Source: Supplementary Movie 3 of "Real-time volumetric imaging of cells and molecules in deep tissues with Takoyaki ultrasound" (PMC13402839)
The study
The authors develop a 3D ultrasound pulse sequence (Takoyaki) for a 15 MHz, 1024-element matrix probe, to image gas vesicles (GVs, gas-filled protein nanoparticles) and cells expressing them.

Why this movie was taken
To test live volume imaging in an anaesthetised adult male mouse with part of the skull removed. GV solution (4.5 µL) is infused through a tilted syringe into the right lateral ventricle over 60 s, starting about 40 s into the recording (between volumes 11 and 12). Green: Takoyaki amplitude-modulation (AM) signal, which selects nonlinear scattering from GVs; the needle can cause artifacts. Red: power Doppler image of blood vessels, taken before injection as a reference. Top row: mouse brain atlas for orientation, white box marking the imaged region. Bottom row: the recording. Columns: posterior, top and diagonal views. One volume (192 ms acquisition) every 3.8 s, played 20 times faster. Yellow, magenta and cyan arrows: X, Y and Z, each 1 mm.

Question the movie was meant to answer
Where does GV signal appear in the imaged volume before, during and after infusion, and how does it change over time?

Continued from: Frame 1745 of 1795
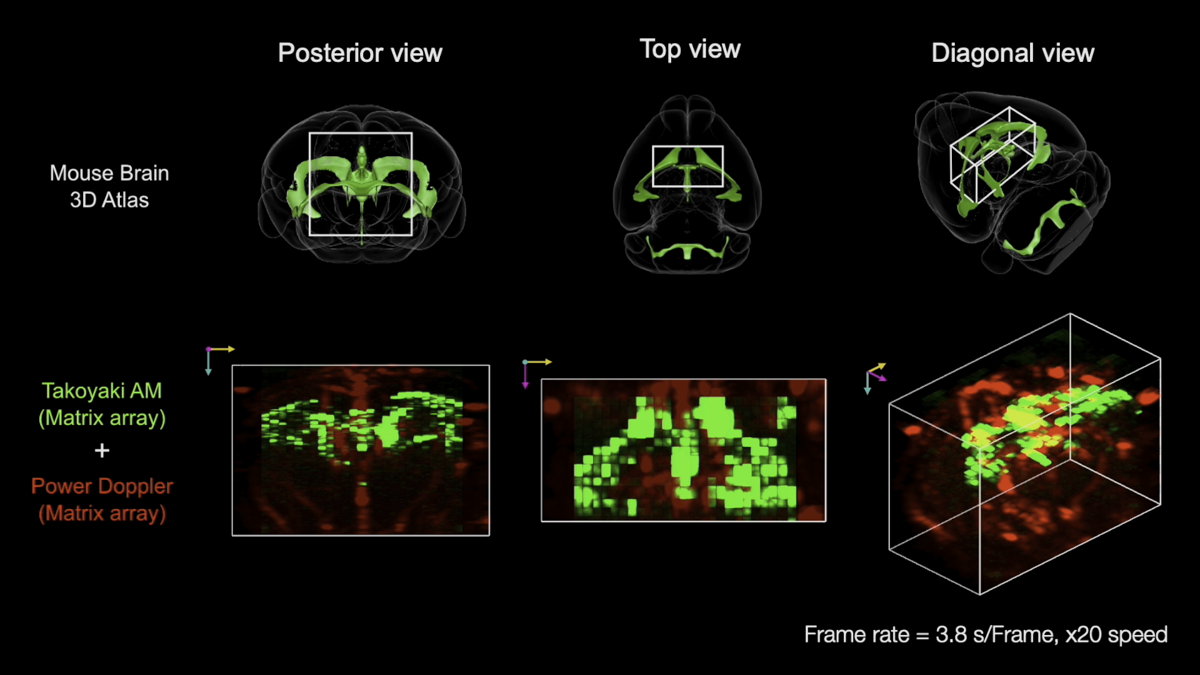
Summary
The lateral ventricles drain through the interventricular foramina into the third ventricle, so fluid forced into one chamber can displace CSF through all of them. For the first 40 s or so, only a small focus gave AM signal. It was probably the needle tip, and it brightened slowly without moving. Within seconds of infusion starting, gas vesicles ran backward and outward along the right lateral ventricle. By about 20 s of infusion they probably reached the third ventricle, where a midline strip grew to about 2 mm by 30 s. They entered the left lateral ventricle from about 28–40 s, and by about 45 s had traced its curved course to the side limit of the AM field. Left-sided filling continued until infusion ended at about 60 s.

Rapid spread then stopped, which fits infusion pressure as its main driver, although most fronts had already reached a limit. For the next seven and a half minutes the vesicles redistributed slowly. The right side first dimmed while the left rear and the width of the third-ventricle strip grew. The left rear then thinned and later partly recovered. Over several minutes a deep midline focus, probably in the ventral third ventricle, rose from background to a bright, steady signal.

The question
The movie answers this well for the overall pattern, less so for route and amount. Before infusion, only a small focus right of the midline is present (frame 1). During infusion, signal fills the right lateral ventricle (149–173), then a midline strip (197–221), then the left lateral ventricle (253–289). Afterward, it persists in all three with nearly constant total displayed signal. The strip broadens (397–837), the link near the presumed left foramen fades (837–1057), the left rear fades and recovers (837–1717), and new signal builds deep on the midline and medial to the left rear trail (837–1497).

Passage through the foramina is inferred, because the links remain broken or projected. Needle and lobe artifacts obscure the signal near the source, saturation hides concentration changes, and the field ends before the fourth ventricle.

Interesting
1. Vesicles reached the left lateral ventricle, apparently against usual drainage. Strong infusion may reverse flow through the left foramen: 0.5 µL/min already exceeds mouse CSF production [PMC12224956], and this infusion ran at 4.5 µL/min. I am fairly confident of left filling, less of the route. Test this by lowering infusion rate at fixed volume while recording ventricular pressure, then checking dye location in sections.

2. The midline strip stopped lengthening by about 30 s, yet a focus about 1.4 mm below it brightened minutes later. The strip may fill a dorsal recess, with vesicles reaching the ventral third ventricle more slowly. The paper's ventricle comparison (Supplementary Movie 4) supports this: its AM image shows a similar deep focus, and the BURST image shows a midline column at and below that depth. BURST is a more sensitive method that collapses vesicles. AM may therefore miss much of the deep filling. Confidence is moderate; reduced shadowing from above could also unmask deep vesicles. Test with BURST at several times after infusion, in separate animals.

3. Signal survived for over seven minutes, with local gains and losses rather than steady clearance. This fits slow mixing, and in other mice tracer clearance from the ventricles was measured over an hour [PMC12224956]. The partial recovery of the left rear means vesicle collapse cannot explain all of its fading. Persistence is clear; what moves the vesicles is not. Test with unsaturated measurements, reduced imaging exposure to assess collapse, and a co-infused fluorescent tracer.

